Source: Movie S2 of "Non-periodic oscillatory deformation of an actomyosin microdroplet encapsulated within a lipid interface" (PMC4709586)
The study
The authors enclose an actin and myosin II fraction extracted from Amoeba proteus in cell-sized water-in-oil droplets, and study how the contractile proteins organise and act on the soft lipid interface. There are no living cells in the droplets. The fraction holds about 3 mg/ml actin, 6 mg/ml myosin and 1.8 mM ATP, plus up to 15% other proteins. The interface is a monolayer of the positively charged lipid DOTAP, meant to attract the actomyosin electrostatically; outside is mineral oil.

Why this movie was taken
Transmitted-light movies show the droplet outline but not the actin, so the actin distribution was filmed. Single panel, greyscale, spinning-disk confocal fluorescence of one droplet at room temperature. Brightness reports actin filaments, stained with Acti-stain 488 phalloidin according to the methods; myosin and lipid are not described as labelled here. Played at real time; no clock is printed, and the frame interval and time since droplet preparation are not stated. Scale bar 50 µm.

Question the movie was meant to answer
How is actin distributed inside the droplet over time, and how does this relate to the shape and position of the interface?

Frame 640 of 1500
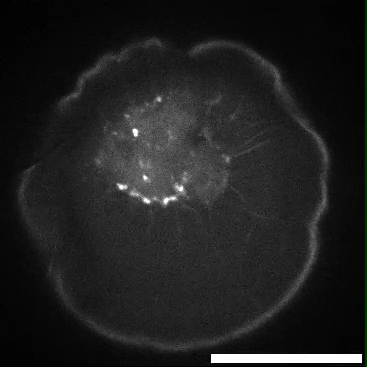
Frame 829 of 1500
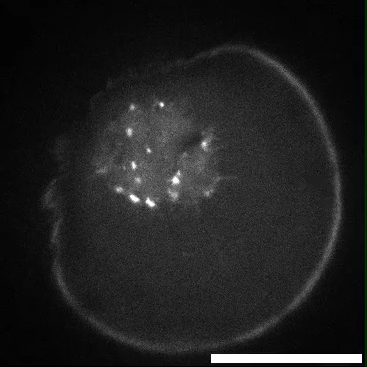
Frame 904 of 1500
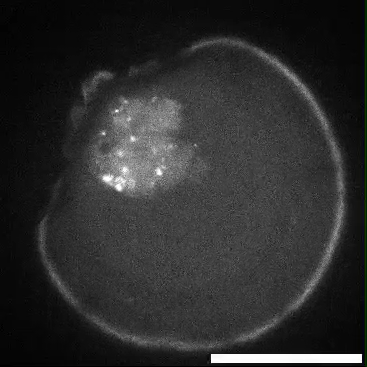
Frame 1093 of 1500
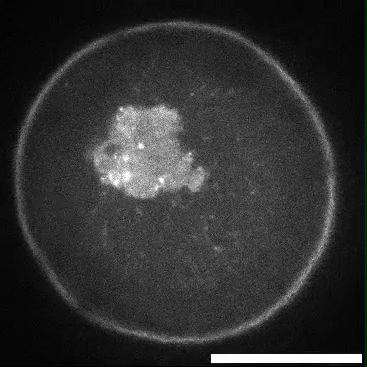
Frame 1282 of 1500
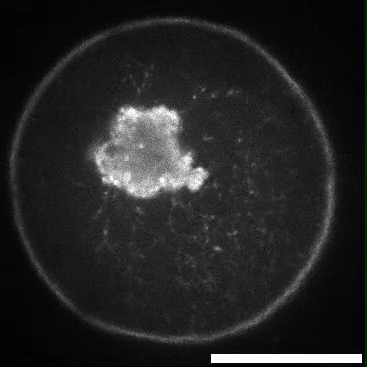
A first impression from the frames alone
Bundles and bright foci are lost before the interface springs back. The frames show an order of events. Bundles still reach out from the body at 829, with only remnants at 856. By 899 the right-hand bundles and the focus at their base are gone, and the body is hazier and nearer the crumpled flank. That flank is still flattened at 899–904, and the droplet is round only by 984. If the order holds at full frame rate, the network changed state first and the interface relaxed afterward, so a simple snap of one link at the cortex is not the whole story. Inference: a system-wide drop in motor activity or connectivity may have removed the load. A focal shift of the body between 856 and 899 could mimic part of this.

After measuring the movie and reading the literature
Actin spots fade before most surface springs back
In one protein-filled droplet, bright spots in the central actin clump began to fade before most of the crumpled surface sprang back, but one patch of surface recovered earlier, and what caused the release was not tested.

What is missing comes first. There is one droplet, one event and one optical plane. Nothing reports myosin or ATP, and the only other movie has no actin channel. The cause of the release is therefore untested.

The reader proposed that the network changed first and the interface relaxed afterwards. For most of the flank this order holds. The bright foci begin a steep fade at frame 859 (interval 856-862). In 30 frames they lose 38% of their contrast, against a worst earlier change of 16%, and 11 of 13 tracked foci reach half contrast. Of fifteen 10-degree sectors of the deformed flank, 12 leave their minimum only after 859 and 13 reach half recovery after it. Neighbouring sectors are not independent.

Three of 15 sectors, one patch at the lower left, count against a global order: they turn outward at 844-847, before the foci fade. Two of these three had rebounded before, at 703-709, without focus loss, so this may be an ordinary oscillation. A long lower-right bundle is still plain at 865, later than the reader thought. The last foci halve after the upper-left has started to unfold, so the phases overlap. The apparent haze is mainly display scaling: the body-to-cytoplasm ratio stays at 2.3-2.4.

The reader's rejection of a single snap stands. My preferred reading is progressive failure of several links, with the core moving toward the crumpled flank as opposing bundles go. That is inferred; detachment sites are not visible. The reader's body-wide loss of activity or connectivity is a real rival. In its favour, foci on both sides of the body fade early, and earlier rebounds came with no more than a 7% focus fall. Axial movement of the body is another: one persisting focus widened and its integrated signal dipped and then returned. Simple blur is unlikely, because the body edge sharpened rather than widened.

The source paper already reports the main sequence. Bundles bridging core and interface are depleted and detach, the core reels them in, and interfacial tension restores the sphere. Fig 3B plots the radius at every angle, and Fig 2A shows foci at 72 s and hardly any at 96 s. Studies in extract droplets describe bridges and breakable clutches between a central aggregate and the boundary. What is left is small: the paper does not discuss or measure how the foci fade relative to surface recoil.

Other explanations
(a) Body-wide drop in motor activity or connectivity (the reader's), about 25%. For: 11 of 13 foci halve within 57 frames, on both sides of the body; the -38% fall has no precedent in frames 400-829; earlier local rebounds had no such fall; most recoil follows. Against: 3 of 15 sectors recoil first, recoil is spread in time, and the body still moves and compacts. Motor activity itself is unmeasured.

(b) Axial or focal shift as main cause of the fading, about 15%. For: in-plane body excess falls 12287 to 7086; a persisting focus widens from 1.5 to 1.9 px by 901-925 and 2.3 by 982, and its integral falls 66 to 38 by 925 but is back at 65 at 982, so it did not simply disperse. Against: ring width stays 7-9 px; simulated blur widens the body edge (14 to 15-16 px) while the real edge sharpens (14 to 11). Movement to another sharp section is NOT excluded.

(c) Display scaling or bleaching: explains haze and brightening, not the fall in ratio.

(d) A single snap: under 5%, recoil is staggered.

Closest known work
Nearest: PMC4709586 (source, opened): same movie; bundle depletion and detachment, then return to sphere, and a tug-of-war. Left over: the focus-fade time course against sector recoil.
PMC7295813 (opened, passages): actomyosin bridges pull a cluster to the droplet edge; laser cutting sends it back. Same link logic; reads cluster position, not interface recoil or foci.
PMC7173961 (opened, passages): breakable clutch between contracting network and boundary. Same release principle, different system and read-out.
PMC12139798 (search abstract only): liposome blebs by cortex detachment or network rupture.
PMC7349012 (opened; searched words gave no match): flows in minimal cortices in droplets.

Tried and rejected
My first verdict, that the early lower-left recoil refutes the order, was too strong: it is 3 of 15 sectors and may be an ordinary oscillation. Narrowed.
'Hazier body' as biology: rejected, ratio to cytoplasm nearly constant.
Automated bundle measures: texture outside the body was flat even where bundles are visible, and the ridge signal was near noise; neither null is used.
Simple defocus: blur predicts a wider edge, the opposite is seen; axial movement stays open.
Far-to-near ordering of focus loss: not supported by focus positions.
Contours in dim crumpled sectors shift by 20 px or more with threshold, so counts are given at two thresholds.

